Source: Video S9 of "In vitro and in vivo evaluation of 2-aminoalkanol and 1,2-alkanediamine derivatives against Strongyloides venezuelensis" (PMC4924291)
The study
The authors test synthetic sphingosine-related compounds on infective third-stage larvae (L3) of the parasitic nematode Strongyloides venezuelensis in culture, and test some of them in infected mice.

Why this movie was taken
It is part of the motility record of cultured L3, at 72 h after adding diamine 17 (tert-butyl N-(1-aminododecan-2-yl) carbamate); companion movies show 24 h and 48 h. About 100 larvae per well were kept in water at 28 °C in 96-well plates, with compound at 1, 10, 35, 70 or 350 µM; controls were larvae in water or with edelfosine. Movement was recorded with a video camera on an inverted light microscope after 2 min of stimulation with natural light. No stain or fluorescent marker is described. The movie opens with a title card ("Diamine 17, In vitro, 72 h"); its last usable frame is labelled "350 µM Diamine 17". It is probably a series of labelled clips, but which conditions are included, and their order, is unsure. Frame interval, playback speed and scale are not given.

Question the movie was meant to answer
Do the larvae move after 72 h with diamine 17, and does their movement differ between the labelled conditions?

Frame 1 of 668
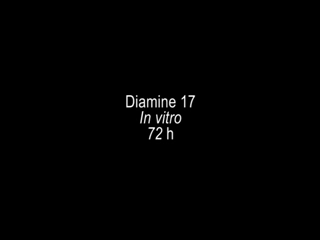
The subject is the infective third-stage larva of *Strongyloides venezuelensis*, a slender, non-feeding nematode that lives on stored reserves until it penetrates a rodent host's skin. From work on nematodes generally, its movement depends on longitudinal body-wall muscles pulling against a pressurised body cavity and an elastic cuticle. Motor neurons excite muscle on one side while the opposite side relaxes, so bends travel along the body. Sustained swimming therefore requires working nerves, muscle, energy supply and an intact body wall, and a failure in any of them could stop it.

The experiment asks whether that system still works after 72 h with diamine 17. This compound has a long hydrocarbon chain and a free amine, resembling sphingosine, so it could probably insert into membranes or disturb sphingolipid metabolism; motility alone cannot tell these apart. Light stimulation before recording helps separate resting larvae from unresponsive ones, although a motionless larva could still be paralysed rather than dead.

The larvae's present state is unknown: this frame is only the title card naming the compound, the in vitro setting and 72 h, with no worms or concentration shown. Any effect must be judged from movement in the clips that follow.

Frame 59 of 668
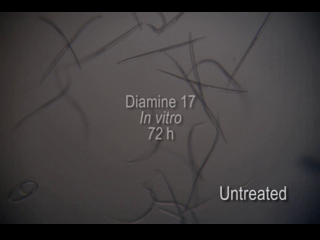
The untreated larvae are already moving as the title fades, so their nerves, muscles and energy supply still work after 72 h without food. Between the first views a folded larva near the upper left swings its free end out straight, one below the centre changes its bend, and the arched larva near the upper right shifts its free end. The crossed pair at the upper left and several straight larvae hold still over the same moments, so a current is not carrying the moving ones. L3 do not feed, so they must have lived on stored reserves, probably mostly lipid. This control shows what starvation, water and handling do on their own, the baseline for any diamine 17 effect.

Their bodies stay slender and tapered, so three days without the drug has not grossly collapsed the body wall. Their postures vary from nearly straight to deeply arced or hooked, as expected if muscle shortens along one side and neighbours are caught at different phases. A still larva could be resting, between strokes or impaired. The oval body with an inner ring could be an egg or a coiled worm; its identity is unclear.

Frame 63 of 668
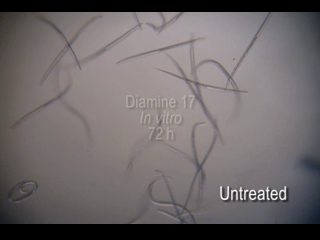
Some untreated larvae are actively bending, so their nerves, muscles and energy supply still work after 72 h without food. In the lower cluster, one larva goes from a shallow bend with a kinked end to a deep, smooth U. Another, below the centre, swings its free end downward and blurs, and the arched larva shifts its arch and extends one end. Muscle shortening along one side while the other lengthens would produce such bends.

Several straight larvae, including the crossed pair at the upper left, barely change over the same frames. A current or stage shift would have carried them too, so the bending is the worms' own, though a moving larva may nudge those it touches. The still larvae could be resting, between strokes or impaired; four frames cannot say. Faintness in the swinging larvae now probably reflects speed as well as depth. The oval body keeps its place and outline, and remains unidentified.

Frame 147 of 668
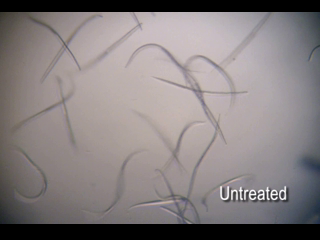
The untreated larvae bend to both sides of the body, so their opposing muscle fields still appear to contract in turn after 72 h. The larva left of the lower cluster goes from a C to nearly straight, then curves the opposite way and ends as an S. The long larva at the upper centre also reverses the bend of its free end. An S needs shortening on opposite sides at different points along the body, which fits travelling waves, though these views are too sparse to follow one wave.

The unidentified oval was a coiled larva, not an egg: it uncoils, loops again, then opens into a hook. Several worms flex repeatedly without travelling far, probably because thrashing in water yields little net progress.

The straight larva at the upper right stays still for most of the interval, then swings and blurs at the end. That suggests rest rather than death, unless a neighbour pushed it. The straight larva across the central group remains nearly still, so untreated motility varies between worms.

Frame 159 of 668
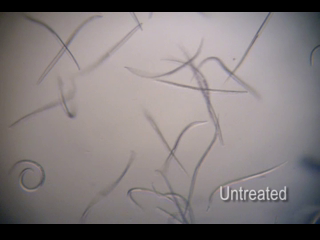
The untreated larvae still drive strong, reversible bends, some over much of the body. The hooked larva at the lower left, apparently the one that uncoiled earlier, winds smoothly into a spiral of more than one turn. Such a coil needs muscle along most of one side to stay shortened together, rather than alternating along the length as in an S. Coiling without drug means that a coiled worm in a treated clip would not by itself show toxicity; losing the ability to uncoil would be more telling.

The arched larva at the upper centre flattens, blurs, then curves the opposite way, fitting a switch in which muscle side dominates. The S-shaped larva straightens, and one in the lower cluster goes from nearly straight to hooked.

The upper-right larva settles straight soon after its swing and then stays still, which suits a brief bout of movement, though a neighbour's push remains possible. The straight larva across the central group still barely moves.

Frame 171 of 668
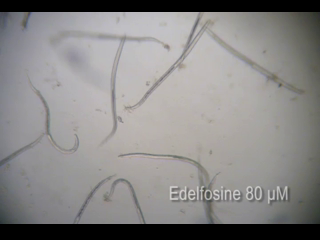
The untreated larvae keep bending to the end of their clip: one left of the lower cluster goes from nearly straight to a C and then an S, and the lower-right larva arches. The spiral larva winds further, from about one and a quarter turns to more than one and a half, so its muscles are still shortening rather than just holding the coil, while the straight larva across the central group stays still.

The scene then cuts to different larvae, in 80 µM edelfosine, the reference drug. In mammalian cells this lipid-like compound enters membranes and disrupts phospholipid metabolism and signalling, which can trigger cell death (PMC3965404); the same may happen in worm tissues. These larvae remain elongated, so their bodies have not dissolved, but several have grainy interiors and material clinging to their tips or sides. That could be leaked contents, damaged cuticle, drug precipitate or debris. Some are straight and others hooked, but one view cannot distinguish fixed postures from bending, so paralysis or death cannot yet be judged.

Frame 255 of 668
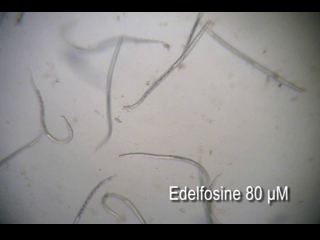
Edelfosine at 80 µM has not stopped every larva: at least three still bend, so the neuromuscular system and energy supply persist in part of this group. The upper-left larva arches its free end one way, reverses into a deep curve, then repeats the cycle, so both opposing muscle fields still work. Its other tip stays near the attached material, perhaps stuck, which would turn swimming strokes into swings. The left hooked larva winds its end tighter and then reopens it, and the lower hooked larva repeatedly swings and refolds, so neither hook is a fixed posture.

The larva hanging beneath the swinging one shifts in step with it and may simply be pushed. Several others, including the crossed pair, the upper-right larva and the grainy lower one, stay still, which fits uneven drug damage or rest, since some controls were also still. Clinging material is not a sign of death by itself, because moving larvae carry it too.

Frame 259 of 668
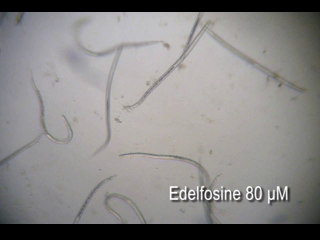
The upper-left larva is still driving its stroke under edelfosine. Its free end sweeps inward and its shallow S becomes a deeper, smoother bowl, as expected if muscle on the concave side shortens further. The change comes early in the interval, and the pause after it is not a held contraction: every larva in view pauses at the same moment, as a nearly repeated video frame would produce.

The larva hanging beneath moves along its own length in the same step, with its curve essentially unchanged. This strengthens the view that its neighbour carries it passively, by contact or sticking, and its displacement should not count as motility.

The lower hooked larva opens slightly, while the left hook barely changes. The crossed, upper-right and grainy larvae stay still, but this interval is too short to separate rest from paralysis or death.

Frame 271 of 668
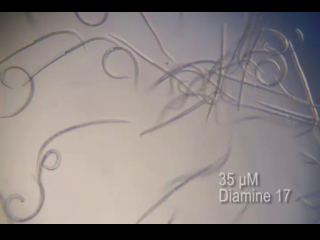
Several edelfosine-treated larvae keep bending to the end of their clip, so 80 µM leaves them some working muscle at 72 h. The upper-left larva reshapes the curve of its free end, the left hook opens slightly, and the lower hooked larva changes from a tight fold to a broader arch. The crossed and upper-right larvae remain still, so the response stays mixed.

The scene then changes to different larvae, in 35 µM diamine 17. Their bodies are still slender, with smooth outlines, so this dose has not grossly broken down the body wall. They carry less clinging material than the edelfosine group, though debris could simply differ between wells. Many hold loops or coils, which need sustained one-sided shortening if active, but controls coil too and a dead worm can stay curved. Others are straight or tangled together, and blur in the tangle could be movement or depth. One view cannot show whether these larvae are active.

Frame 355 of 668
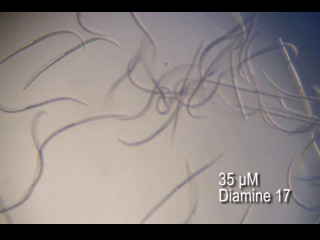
Diamine 17 at 35 µM leaves many larvae vigorously motile after 72 h, so their nerves, muscles and energy supply still work. The coils left open in the last note prove active: the left-hand larva unwinds to a C, then relaxes through an S into a shallow wave. The looped larva left of the tangle opens and re-bends repeatedly. The small loop at lower left narrows to a thin fold, probably partly by turning out of the plane of view since its bend darkens, then springs out into an extended end. Uncoiling and then bending the other way needs one muscle side to release and the opposite side to shorten, so these worms are not locked in contraction.

The tangle also reshapes continually, though its worms must push one another; the separate larvae are better evidence. The two grainy larvae at the upper left barely move and could be resting, paralysed or dead. Overall, more larvae visibly bend here than in the edelfosine clip, but differences in crowding and field of view prevent a fair comparison of potency.

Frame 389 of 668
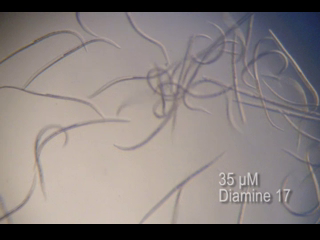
The larvae in 35 µM diamine 17 keep moving to near the end of their clip, and different worms reshape differently at the same time, as expected if each drives its own bends rather than drifting in a current. The left-hand larva holds its shallow wave with little change, then quickly flattens its trough and pushes its free end toward the long larva below. The worm lying against that long larva curls one end into a hook while its other end comes free, although its partner scarcely moves. The curved larva beside the straight one at lower centre straightens.

In the tangle, one larva folds into a flat loop, then a free end reaches outward. Its brief dark, foreshortened tip suggests that it bent toward or away from the viewer, so some swinging is hidden in this flat view.

The two grainy larvae and the lower-centre straight worm stay nearly still. In the grainy pair, prolonged stillness makes a pause between strokes less likely, but it cannot separate rest from paralysis or death. The arc below the tangle shifts only slightly now, but it bowed from nearly straight earlier in the clip. Its quiet spell is therefore a pause, or a shape set by the worms pulling on it.

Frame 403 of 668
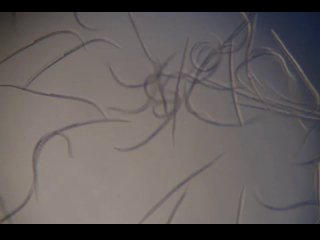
The larvae in 35 µM diamine 17 can still reverse their bends at the end of the clip, so both opposing muscle fields still work in these worms. At the left of the tangle, one free end goes from an upward arch through nearly straight to an upturned hook, while another swings from hanging down to reaching outward. The lower-right larva opens from a deep U into a shallow wave.

Control also reaches short stretches of body: the worm against the still long larva relaxes its hook, then its extreme tip bends outward, the opposite way. In *C. elegans*, head muscles have finer nerve control than the rest of the body, but head and tail cannot be told apart here.

The short larva at lower centre bows and straightens again, which fits repeated strokes. The grainy pair remain nearly still, so the mixed response persists; the arc below the tangle is quiet too, but it bent earlier and may only be pausing. The dimming is probably the clip fading out, not a change in the worms.

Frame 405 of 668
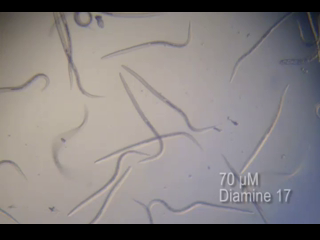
The movie cuts to different larvae, now in 70 µM diamine 17, double the last dose. Most keep slender, smooth outlines, so the body wall has not grossly failed in them; one grainy, ragged body near the upper-right edge could be a degenerating larva or debris.

Head and tail can now probably be told apart. In the two central larvae, a pale half meets a darker half near mid-body. *Strongyloides* L3 have an oesophagus reaching almost halfway along the body, followed by an intestine, so the pale half is probably the front.

Several larvae share a posture, with one half nearly straight and the other curved or hooked; in the central pair the curved end is the presumed tail. This could reflect uneven muscle tone or weakened anterior bending, but also a chance phase of the stroke. The larva at lower centre carries several alternating bends, as in an undulation. The blurred larva at the left may be moving or at another depth, so motility remains unjudged.

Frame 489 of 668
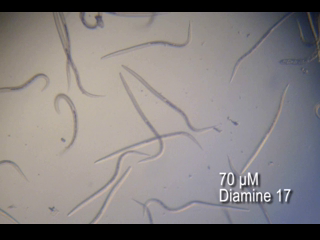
At 70 µM diamine 17, most larvae in view have stopped bending, but a few still swim, so the group is sharply divided. The larva near the left edge, blurred in the last note, thrashes: it straightens, curls almost into a ring, reverses its curve, then hooks again. Both opposing muscle fields must still work. Its presumed front, the paler half, makes the final tight hook, so the drug has not weakened the anterior in every worm. A larva at the lower right swings its free end repeatedly. The loop at the upper edge keeps changing too: it slides into view as a ring, withdraws to a hook, then returns, though a hidden neighbour could be pushing it.

The central pair and most larvae around them hold their curves almost unchanged, so the posture is not just a passing stroke phase, as I allowed earlier. Sustained muscle tone, flaccid paralysis and death all remain possible. The undulating larva shifts only slightly, perhaps nudged by the lower-right swimmer. Over 20 frames about 13% of the larval outline changes here, against about 61% at 35 µM, which suggests a dose effect, though crowding differs. Survivors may have taken up less drug or resisted it better.

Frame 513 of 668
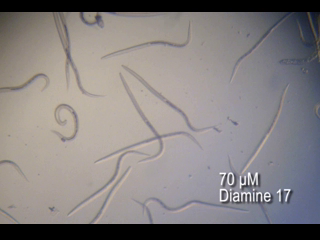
The left-hand larva in 70 µM diamine 17 winds from an open hook into a spiral, so it can still hold and deepen a one-sided contraction along much of its body. Its presumed front, the paler half, curls inward step by step, while the darker rear sweeps round until the tail crosses a small particle. The concave side stays the same throughout, so the muscles there probably shorten further while those opposite lengthen. This looks smoother than its earlier reversals, but an untreated larva wound into a spiral over about as many frames, so neither the coil nor its gradual winding is evidence of toxicity.

The loop at the upper edge withdraws steadily, and blurred body ends at the upper and lower edges swing briefly into view, so a few other larvae probably still move too. The central pair and most of their neighbours keep the same curves, and the undulating larva is still now, which fits the idea that its earlier shift was passive. Their longer stillness strengthens the case for drug-induced immobility, but cannot separate paralysis from death.

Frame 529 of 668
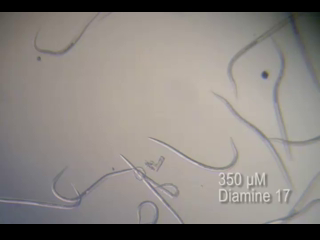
The spiral larva in 70 µM diamine 17 unwinds before its clip ends, so it can release a coil as well as hold one. Its presumed front opens from the inner turn into a broad hook, while its tail barely moves. The muscles on the concave side probably relax, helped by the elastic cuticle or by shortening on the opposite side. A body end also flicks briefly into view at the upper edge, but the central pair and most neighbours keep their curves, so the divided response persists.

The movie then cuts to different larvae in 350 µM, the highest dose. Their bodies remain slender and mostly smooth-edged, so even this dose has not dissolved the body wall. Several pair a nearly straight stretch with a hooked end, much like the still larvae at 70 µM, and others are looped. The angular material beside the crossed larvae could be precipitated drug or debris. This single view cannot show whether these postures are fixed.

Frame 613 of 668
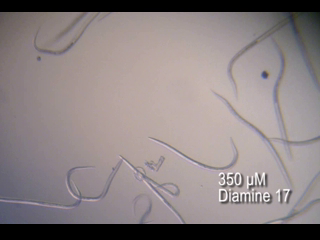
Even 350 µM diamine 17 leaves a few larvae with working nerves and muscle after 72 h, though most in view hold still. The lower-left larva changes slowly from an S into a deep open curve: its hook folds over and its counter-bend flattens. Muscles on one side probably shorten along more of the body while the opposite side relaxes. A particle beside it stays put as the body shifts, arguing against a current. The larva at the lower edge moves faster, opening its loop, passing through an S and coiling again, so both opposing muscle fields still work. A blurred body also sweeps in from the upper edge.

The central hooked larva, the crossed straight worm and the group at the right keep their curves, so these postures are not passing stroke phases, but paralysis and death remain indistinguishable. The mixed response resembles that at 70 µM. If the angular material is precipitated drug, limited solubility might cap the dissolved dose, but that is a guess.

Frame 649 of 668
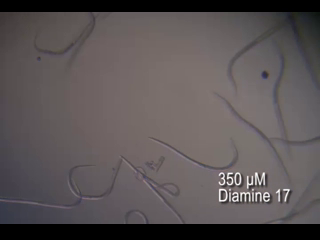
A few larvae in 350 µM diamine 17 still bend as their clip fades out, so the highest dose has not abolished neuromuscular function in every worm after 72 h. The larva at the lower edge closes its open coil into a loop, then draws most of it out of view, leaving an arch that keeps shifting. The blurred swimmer at the upper left sweeps its free end across the arm of the U-shaped larva and out the other side. The U's far tip stays put, so any change in the near arm could be a push. The lower-left larva only slightly squares its curve, a weak, slow adjustment.

The central hooked larva, the crossed straight worm and the right-hand group hold their shapes throughout. Over the movie, fewer larvae visibly move at 70 and 350 µM than at 35 µM, which fits a dose-related loss of motility. Small, unequal fields and some still controls limit that comparison, and stillness alone cannot establish death.

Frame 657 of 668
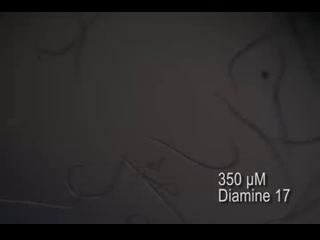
A few larvae in 350 µM diamine 17 keep moving as the clip fades, so the last view still shows impaired motility across the group rather than complete paralysis. The upper-left swimmer swings its free end from a slant to hanging nearly straight down, while the near arm of the U-shaped larva moves inward and narrows the U. The U's far tip stays put, so no current carried the worm. The arm could be bending by its own muscle, but the swimmer crosses it there and may simply be pushing it.

The arch of the larva at the lower edge sinks further out of view, continuing its withdrawal. The lower-left larva changes too little to call, since its thin tip is being lost in the fade.

The central hooked larva, the crossed straight worm and the right-hand group keep their curves. This adds little to the evidence for immobility over so short an interval, and paralysis still cannot be told from death.

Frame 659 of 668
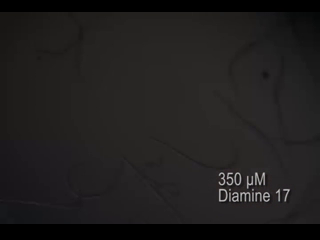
The larvae in 350 µM diamine 17 show no clear new movement over this very short interval, so the divided response stands: a few worms were still bending shortly before, while most held still. The central hooked larva keeps the same straight stretch and upturned end, and the crossed straight worm and the right-hand group also hold their curves. Two frames are too few to add to the case for paralysis or death.

Where the upper-left swimmer crosses the U-shaped larva, the visible outline leans slightly differently near the upper edge, which could be the last of a stroke. The fade now hides too much to say which body moved, or whether the U's arm bends by itself. The arch at the lower edge can no longer be made out, but the dimming alone could explain that, so it is not evidence of further withdrawal.

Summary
Infective *Strongyloides* larvae do not feed, so their swimming depends on stored energy, nerves, body-wall muscles acting on opposite sides, internal pressure and an elastic cuticle. The frames give order but not real time. Untreated larvae (frames 55–169) are moving from their first view: they bend, reverse, coil and uncoil, although some stay still. In 80 µM edelfosine (171–269), at least three larvae keep bending while several do not, and one is apparently carried by its neighbour. In 35 µM diamine 17 (271–403), many larvae uncoil and reverse their bends, so both muscle sides work. In 70 µM (405–527), most hold fixed curves, but one thrashes, winds into a spiral and unwinds, one swings at the lower right, and a loop at the upper edge slides in and out of view. In 350 µM (529–659), most again hold still while a few bend until the fade. Most bodies remain slender, so motility loss does not require gross breakdown of the body wall. Its cause, whether nerve, muscle, energy or membrane failure, cannot be seen.

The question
Some larvae still move after 72 h at every diamine 17 dose shown, but movement clearly differs between conditions. Over 20 frames, the share of larval outline that changes is about 60% in untreated larvae, 30% in edelfosine, 61% at 35 µM, and 13% at both 70 and 350 µM. So 35 µM is not visibly different from untreated, 70 and 350 µM are strongly reduced, and no difference between these two is evident. The movie answers the question only partly: each condition has one small, unequally crowded field, some control larvae are also still, and stillness cannot separate rest, paralysis and death. The 1 and 10 µM doses do not appear in the movie. The untreated and edelfosine clips also appear in the 72 h diamine 18 movie, so they are not independent controls for each drug.

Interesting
First, the loss of movement appears late. The same measure in the companion diamine 17 movies gives about 65% at 70 µM and 39% at 350 µM after 24 h, and 58% and 50% after 48 h, before both fall to 13% at 72 h. This argues against a fast block of nerve or muscle as the sole effect and would suit slow uptake, membrane injury or energy loss, but that is a guess. My confidence is moderate, because the fields differ between days. Following the same wells from 24 to 72 h with ATP and vital-dye assays would test it.

Second, many still larvae at 70 and 350 µM pair a nearly straight stretch with a hooked end, probably the tail in the central pair at 70 µM. This could mean uneven muscle tone or a resting shape of the paralysed body. I am confident of the posture, but not of its cause. Scoring curvature along many larvae, and comparing them with heat-killed and levamisole-treated larvae, would test this.

Third, a few larvae remain active at 350 µM, much as at 70 µM, and the survivors are not uniformly slow: the lower-right swimmer at 70 µM repeats its stroke about every 28 frames, close to an untreated larva at about 26. The 70 µM spiral (489–513) winds over about as many frames as the untreated one (147–169), though the latter winds further; only the 350 µM larva that deepens its curve over 529–613 looks slow. This fits an all-or-none loss in individuals better than general weakening, with limited solubility, uneven uptake or tolerance as possible reasons. My confidence is low because few larvae are seen. Measuring dissolved and worm-bound drug, then washing and retesting the survivors, could separate these.

